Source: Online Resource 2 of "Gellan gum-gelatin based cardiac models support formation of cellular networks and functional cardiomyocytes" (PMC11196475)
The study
The authors build 3D human heart models in a gellan gum-gelatin hydrogel. Adipose-derived stromal cells (ASC), with or without GFP-expressing umbilical vein endothelial cells, are embedded in the gel; after 7 days cardiomyocytes made from induced pluripotent stem cells of a healthy donor are seeded on top. They compare these with cardiomyocyte-only cultures and test cell structure and function.

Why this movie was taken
It is cited where the paper describes cardiomyocytes in the multi- and co-cultures. It is a single-panel monochrome transmitted-light video with no fluorescent marker, so cell types are not colour-coded. The file has no own caption; whether endothelial cells are present, the medium and the culture day are not stated. The methods say such videos were recorded at 30 frames per second for 30-60 s, but this clip's timing is not stated. No scale bar or clock is visible in the supplied frames.

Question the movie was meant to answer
What movement, if any, occurs in the cells and in the hydrogel around them, and how are movements in different parts of the field related in time?

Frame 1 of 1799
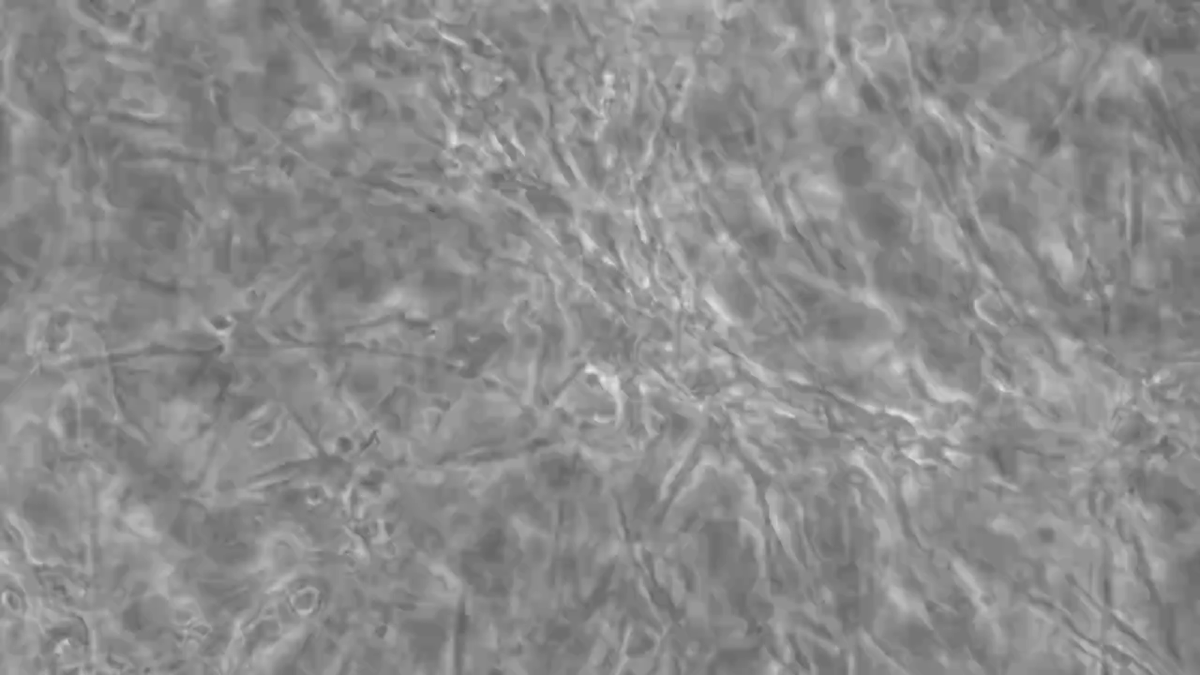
This culture is a small engineered piece of human heart tissue: adipose-derived stromal cells spread and lay down matrix inside a soft gellan gum-gelatin gel, and stem-cell-derived cardiomyocytes sit on top and supply the contractile force. In such cardiomyocytes generally, an action potential lets calcium in, the sarcoplasmic reticulum releases more, and sarcomeres shorten until calcium is pumped away. Gap junctions pass the excitation between neighbours, while adhesions carry the force into matrix and stroma, so passive cells and gel can be dragged along by a beating cell. The movie asks whether anything moves, and whether separate regions move together, which would suggest electrical coupling, mechanical linkage or both.

Here the cells already form a dense, layered network. Elongated cells or bundles run roughly parallel through the centre and converge on a crowded node, an arrangement that could channel tension, while sparser cells on one side extend long, thin processes and a few rounded cells lie among them. The slender shapes fit spread stromal cells, but unlabelled refractive contrast cannot separate them from cardiomyocytes or possible endothelial cells, and no striations are resolved. A single frame cannot tell whether the tissue is contracted, relaxed or quiescent, so it serves as the positional reference.

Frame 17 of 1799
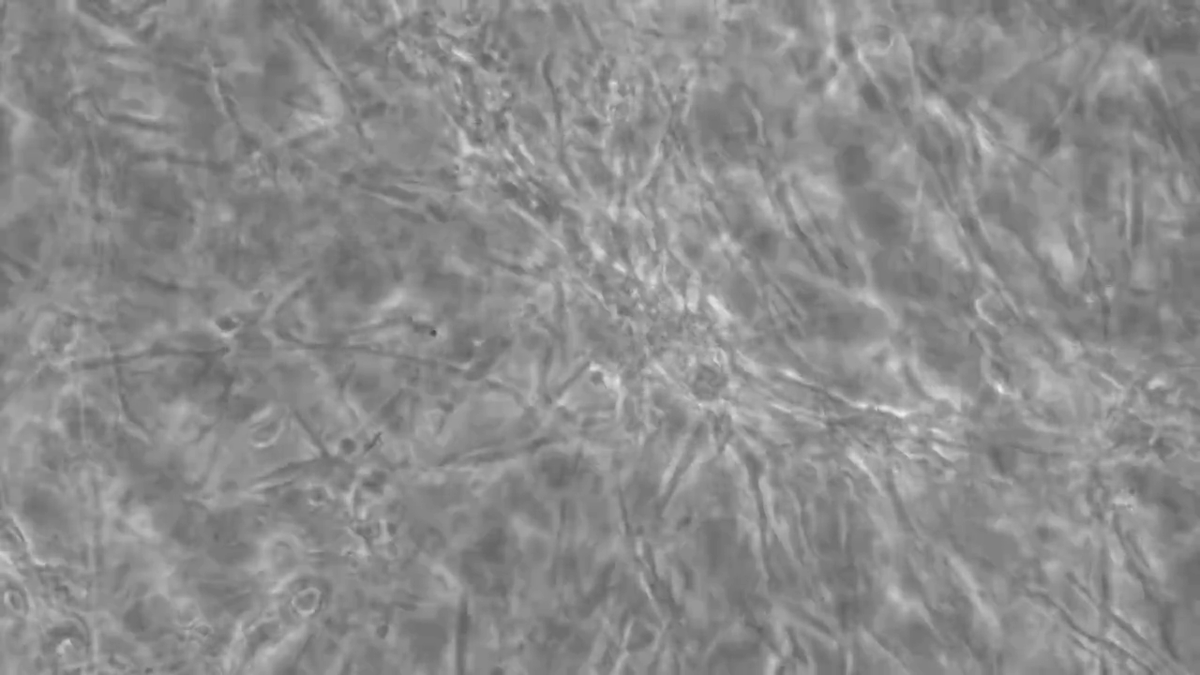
The tissue contracts at the very start of the clip and is then held shortened. Between the first frame and about frame 7 the central strand bunches, its far arm draws in toward the crowded node, and the cells below the node are pulled up toward it; from about frame 7 to 17 these positions hardly change. Some apparent change comes from the video sharpening after the first frame, but that cannot pull opposite arms toward one node. Probably an action potential has released calcium and sarcomeres are shortening, with attached cells dragged along. If the clip runs at 30 frames per second, shortening takes about 0.2 s and the hold about 0.3 s so far, far too fast for crawling and plausible for stem-cell-derived cardiomyocytes.

The core is a granular, crowded band, with a rounded, textured body at the node where elongated cells radiate outward. This could be a cardiomyocyte cluster anchored to stromal cells, but nothing here identifies it. The thin processes on the sparse side shift only slightly toward the strand, and the rounded cells in the lower corner barely move, so pull fades with distance. The first frame therefore shows the tissue just before or early in shortening, and frame 17 shows it contracted.

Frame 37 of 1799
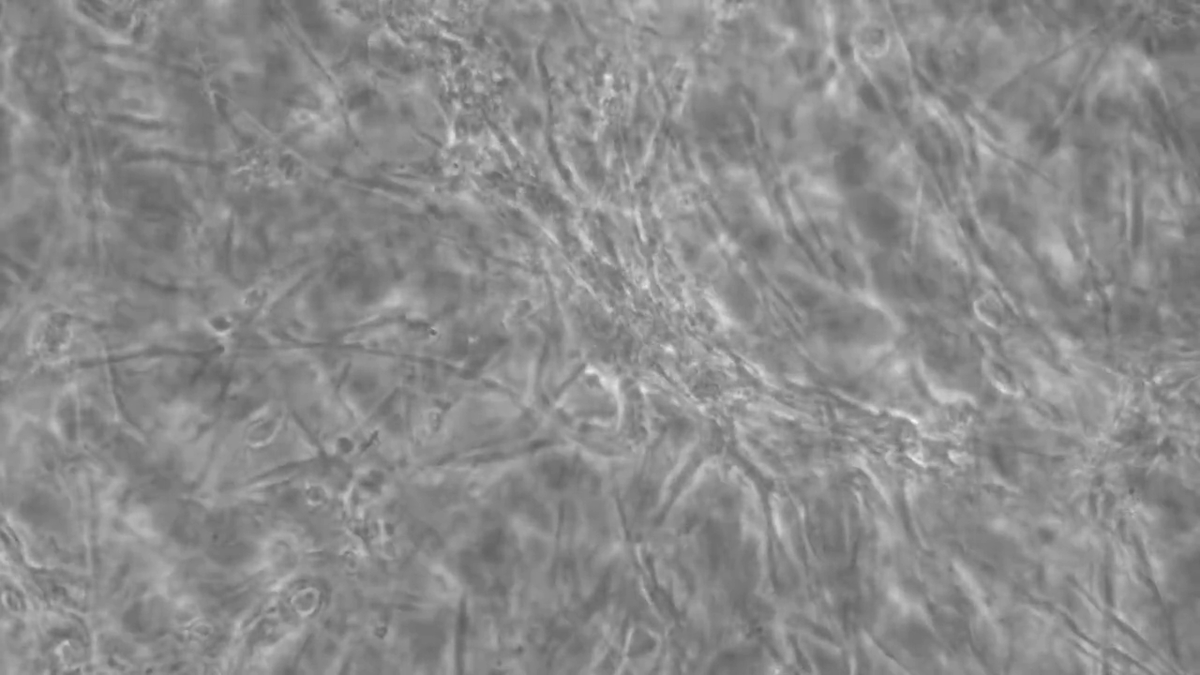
The tissue is now relaxing at the end of its first beat. Starting at about frames 19–22 and nearly settled by 28–31, the compact, rounded node opens into a longer strand. Its far arm and the cells below it move back outward, the thin processes on the sparse side shift slightly the same way, and the distant rounded cells near the lower corner barely move. Probably calcium is being cleared, sarcomeres are releasing, and stretched cells, matrix and gel recoil. If recording was at 30 frames per second, this took roughly 0.4 s, plausible for cardiomyocyte relaxation and too fast for crawling.

The strand had stayed close to its fully contracted position until about frame 16, so force is held for a while before release. Some detail also changes focus, so movement in depth is likely. The sparse processes move in the same few frames as the band, which fits mechanical dragging, but they have not fully returned by frame 37, when about a fifth of their change remains. Neither dragging nor electrical coupling is proven.

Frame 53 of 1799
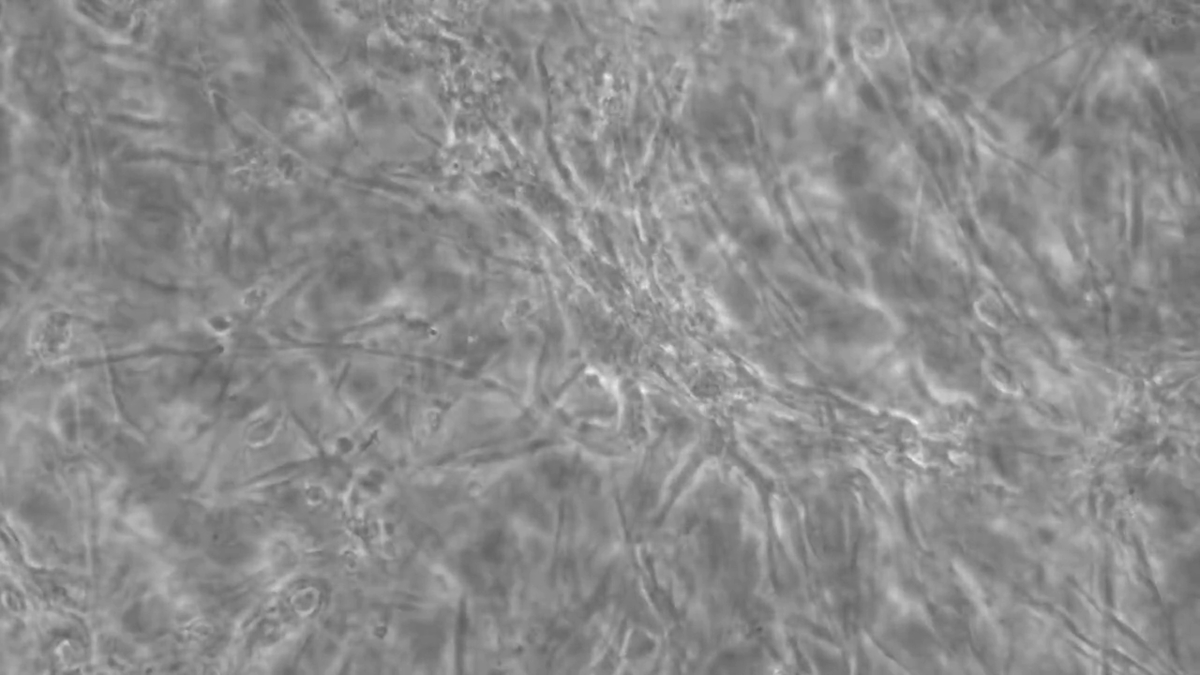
The central strand now rests in its extended state, probably diastole between beats, but the sparse side is still settling. From frame 37 to 53 the strand and far arm keep their length, while the thin processes and the tissue around them go on drifting slowly back: about a fifth of their contraction-related change remains at frame 37 and about a tenth at 53. The contractile core has therefore finished most of its recoil while its softer surroundings still creep, as expected if gel, matrix or stretched stromal cells are viscoelastic; slow residual relaxation of cardiomyocytes could look similar. In resting cardiomyocytes generally, calcium stays low and few cross-bridges pull until the next action potential.

Counting from about frame 30, the pause is already more than 20 frames, roughly 0.8 s if recording was at 30 frames per second, so the rhythm is slow or irregular. No separate region contracts on its own during the pause. That argues against an independently beating group within this interval, but cannot separate electrical from mechanical coupling.

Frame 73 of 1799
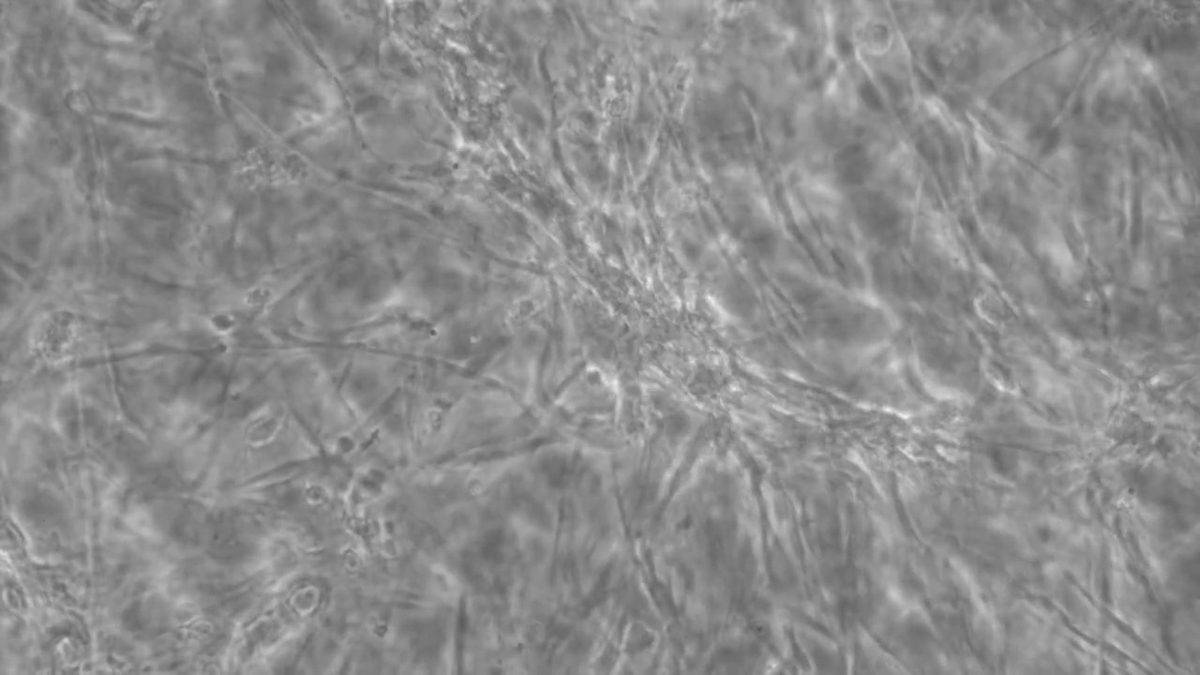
The tissue starts a new beat at the end of this interval. The strand holds its extended length through frame 67, has begun to move by 70, and by 73 is a little over halfway to the contracted position it held near frames 7–16. The cells radiating below the node are drawn toward it, its granular core bunches, and the upper and far arms change shape and focus, so some movement is probably in depth. Most likely an action potential has released calcium and sarcomeres are pulling on attached cells and gel.

This onset supports reading the long pause as diastole: about 40 frames, or 1.3 s if recorded at 30 frames per second. It also closes the first full cycle: the opening contraction passed its midpoint near frame 2 and this one near frame 72, so the first period is about 70 frames (2.3 s). The steep part of shortening is faster than the earlier relaxation.

The sparse processes, which had almost finished creeping back by about frame 64, now shift slightly toward the strand again, while the rounded cells in the lower corner barely move, which fits force fading through the gel. The separate cluster beyond the far arm starts within the same few frames, but this sampling cannot distinguish conducted excitation from passive pulling.

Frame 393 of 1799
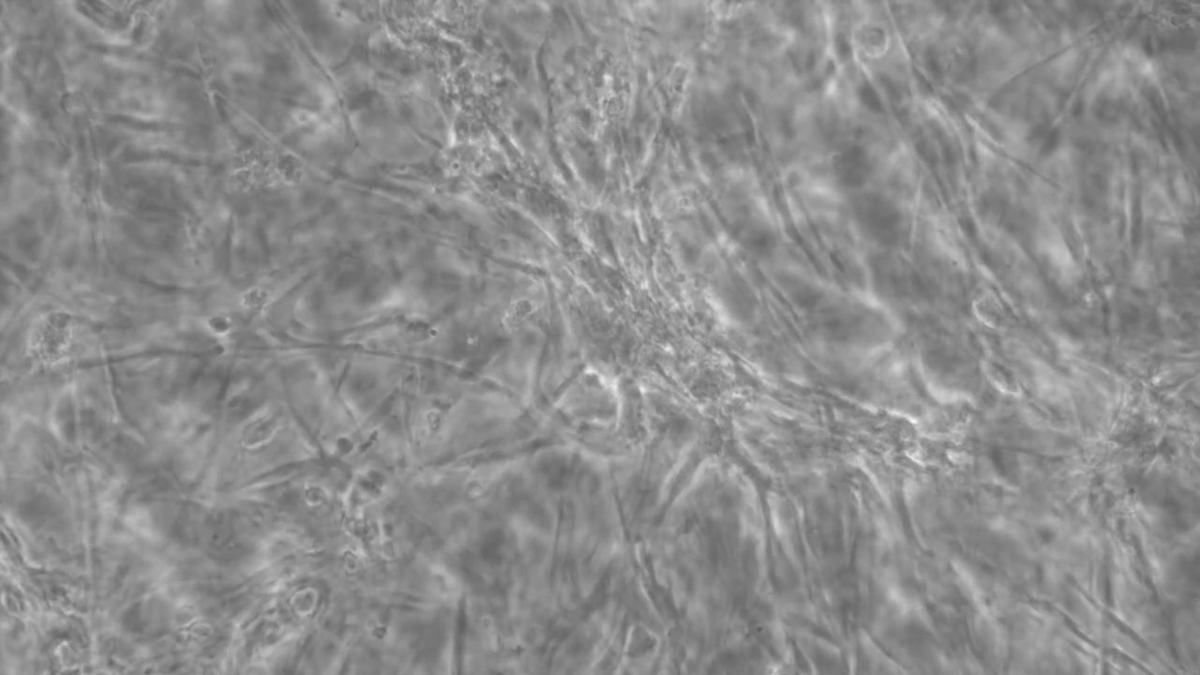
The tissue keeps up a regular beat, shortening and recoiling without visible loss of strength. Four further contractions follow the one that began near frame 72, with midpoints of shortening near 142, 216, 288 and 362. The period is therefore 70–74 frames, averaging about 73 (2.4 s, or 25 beats per minute, at 30 frames per second): slow and steady.

In the latest beat the strand starts shortening at about frame 359, is fully bunched from about 367 to 382, and is almost extended again by 393. The full contraction is thus held for about 15 frames (0.5 s), probably because calcium remains raised through a long action potential or slow clearance. The node's textured body persists at rest, so it is a lasting structure that rounds up under tension. Both end states recur, so the gel and cell attachments probably recoil elastically, without lasting slippage.

The cluster beyond the far arm keeps the same phase as the strand. It also compacts, its cells drawing in from several sides, and they shift roughly two to four times as far as the cells between cluster and arm. A pull from the strand alone should fade along that bridge, so the cluster probably contains contracting cardiomyocytes of its own, although unseen links at another depth and focus changes leave room for passive pulling.

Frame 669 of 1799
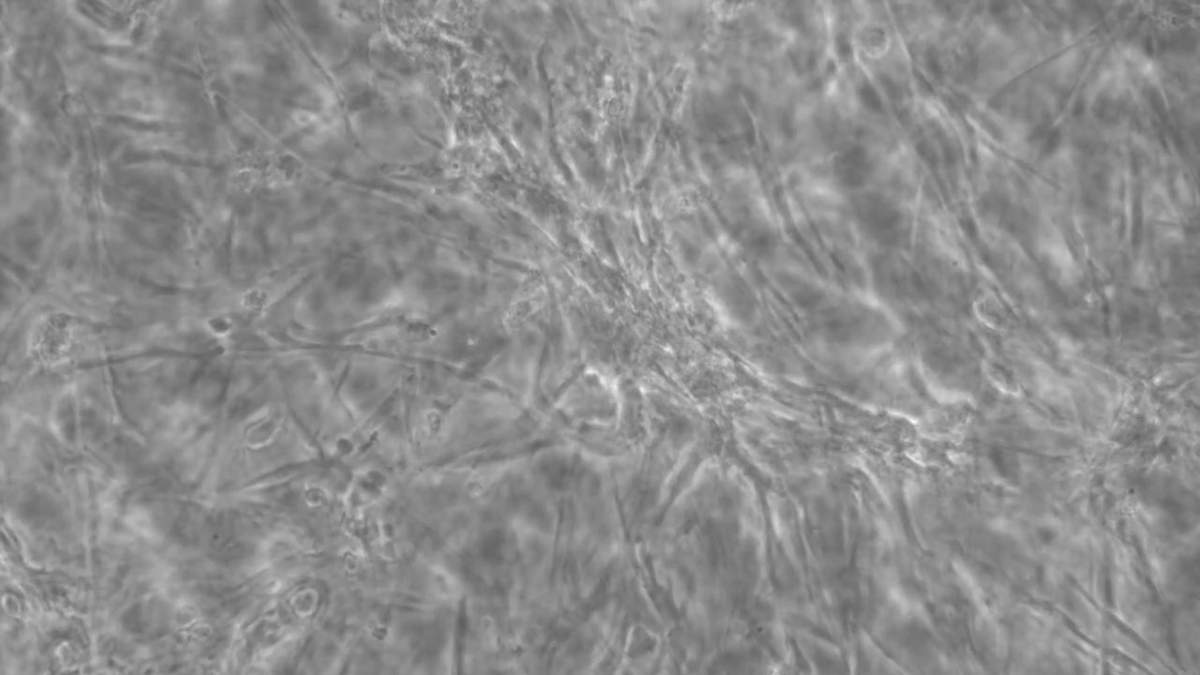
The tissue is still beating with the same strength and in the same pattern, and the current frame catches the end of a relaxation. In the latest beat the central strand rests extended through about frame 634, is bunched from about 643 to 655, and has largely lengthened again by 669, with the granular node rounding up and the upper arm drawn toward it much as before. Neither fatigue nor remodelling of the contractile path is evident.

One earlier beat looks cut short. The contraction that began near frame 433 is still fully developed at 448, yet the whole field, including the slowly recoiling sparse processes, is at rest by 451. Normal relaxation takes about 11 frames, so frames are probably missing here, roughly 17 judging by the rhythm. That explains why the next contraction comes only 54 frames after the last and why four beats appear to average 69 frames; with the gap allowed for, they average about 73. Pacemaking itself varies somewhat: one interval before the latest beat is about 80 frames (2.7 s if recorded at 30 frames per second), the longest so far.

A small cell beside the strand, drawn toward it during contraction, has covered most but not all of its way back by 669, as has the strand, so recoil is still finishing, as expected if this cell is pulled passively through attachments or gel.

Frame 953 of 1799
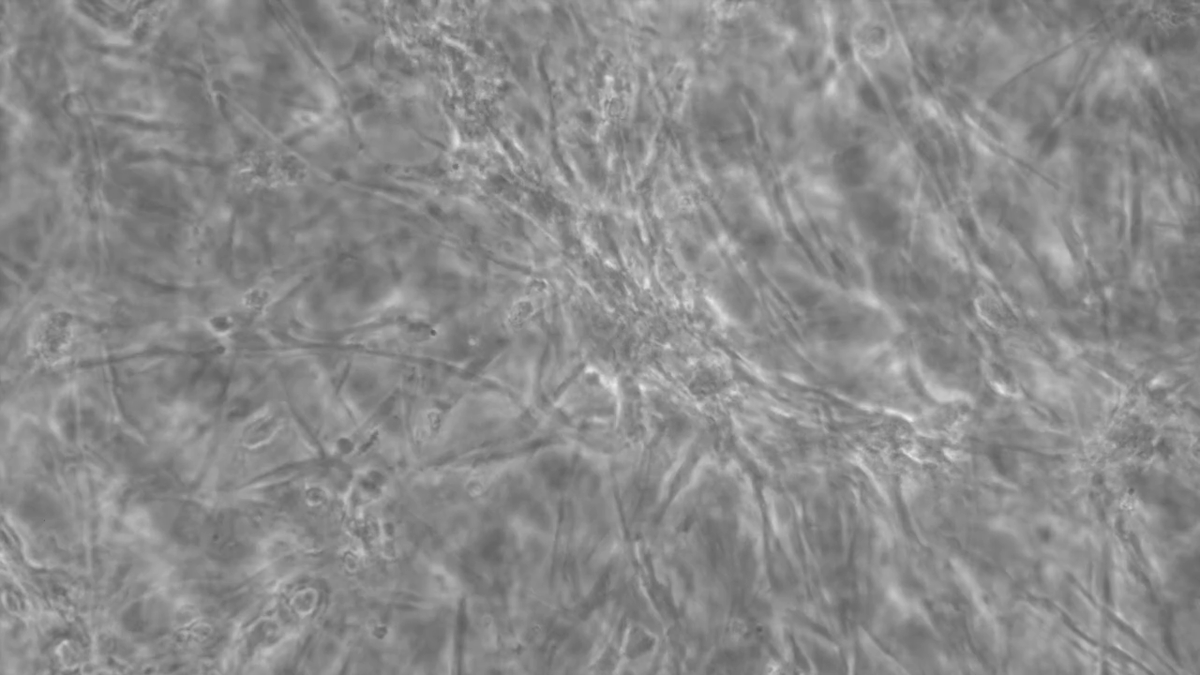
The tissue is still contracting and recoiling with the same pattern and similar amplitude, and the current frame catches it partway through relaxation. The central strand is extended from 890 to 917, partly shortened at 926, bunched at 935 and 944, and lengthening at 953, where the node is still rounded. Both end states closely match earlier beats, so calcium handling, force generation and attachments show no sign of running down or slipping.

Four contractions begin in this interval, 71–74 frames apart, and the latest relaxation comes about 288 frames after the one near 662, an average of 72 frames (2.4 s if recorded at 30 frames per second). Pacemaking has therefore returned to its usual period after the single long pause before the previous beat examined, with no steady acceleration or slowing.

During the hold, the tip of a sparse-side process changes focus along with the strand, while the rounded corner cells barely move. This favours tension transmitted through processes and gel, probably partly in depth, though conducted excitation remains possible.

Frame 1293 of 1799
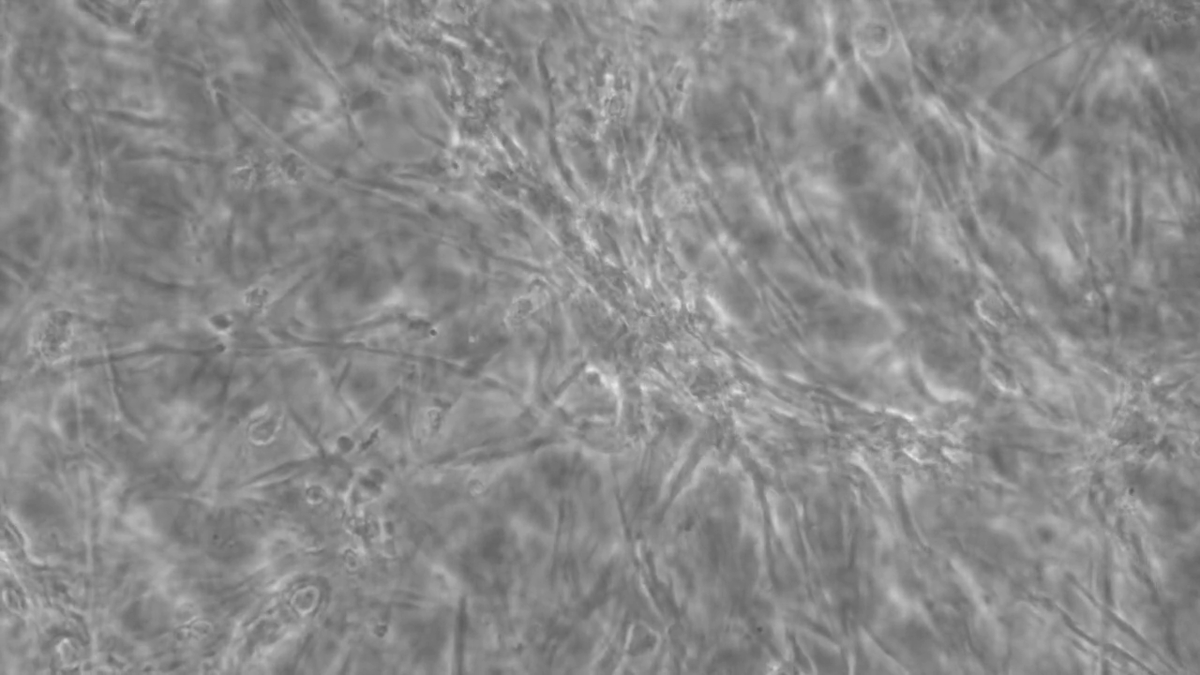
The tissue is keeping up the same beat, and the current frame catches the start of another contraction. The central strand is partly shortened at frame 1221, bunched with its node rounded at 1230 and 1239, lengthening at 1248, extended from 1257 to 1284 and just beginning to shorten again at 1293. Two successive onsets therefore lie about 72 frames apart (2.4 s, or 25 beats per minute, if recorded at 30 frames per second). This supports the period inferred earlier across unseen beats and makes progressive change in pacemaking unlikely.

The strand's bunched and extended states still match those of earlier beats. Probably each excitation releases and clears a similar calcium load, while attachments and gel restore the same resting length. The cells below the node follow the strand, and the far cluster shows no separate rhythm, so the regions remain coupled. At nine-frame spacing, fast electrical conduction and passive pulling would still look alike.

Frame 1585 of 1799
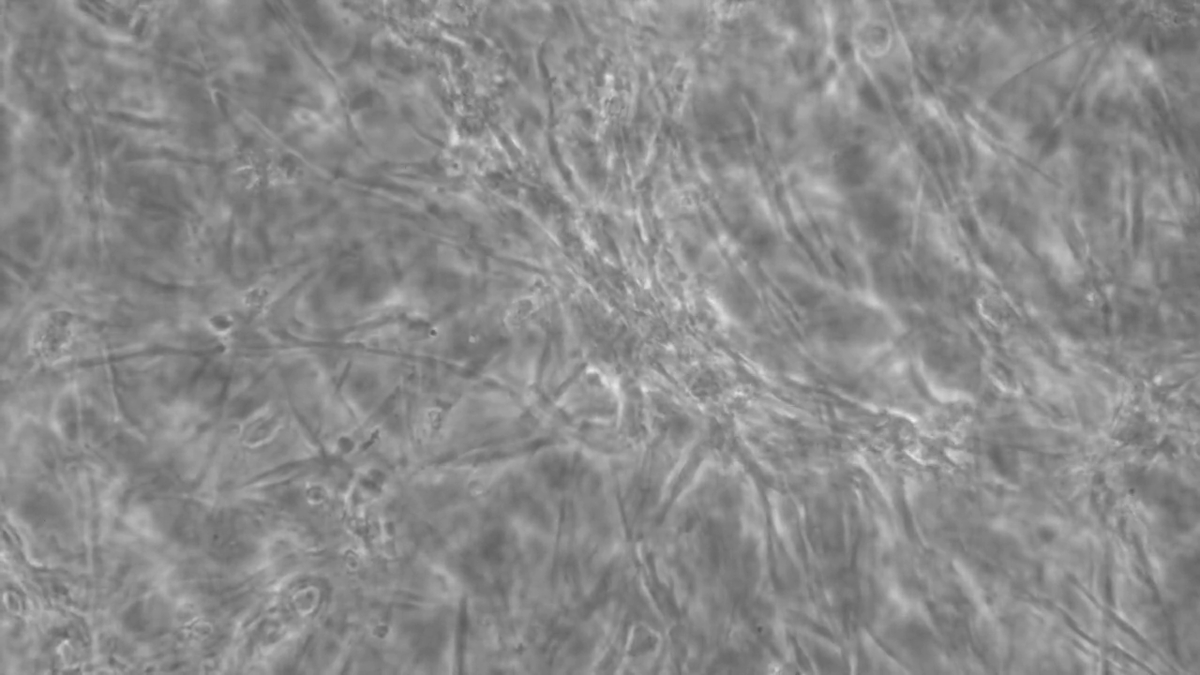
The tissue keeps contracting and recoiling through four more beats, and the current frame catches the start of the next contraction. The strand is partway into shortening at about frame 1516, bunched around its rounded node from about 1522 to 1534, lengthening at 1540 and extended from 1549 to 1582; by 1585 the node and upper arm have begun to move, about a fifth of the way to the contracted position. Shortening takes about 9 frames and recoil about 11 (0.3 and 0.4 s if recorded at 30 frames per second), as expected if force develops more abruptly than calcium clearance and gel recoil let it fall.

Lengthening near 1540 comes about 293 frames after that near 1247, so four beats average about 73 frames (25 beats per minute at 30 frames per second), with individual intervals of 71–75. Pacemaking, stroke and resting length remain stable, with no sign of fatigue or attachment slippage. The far cluster still shows no independent beat.

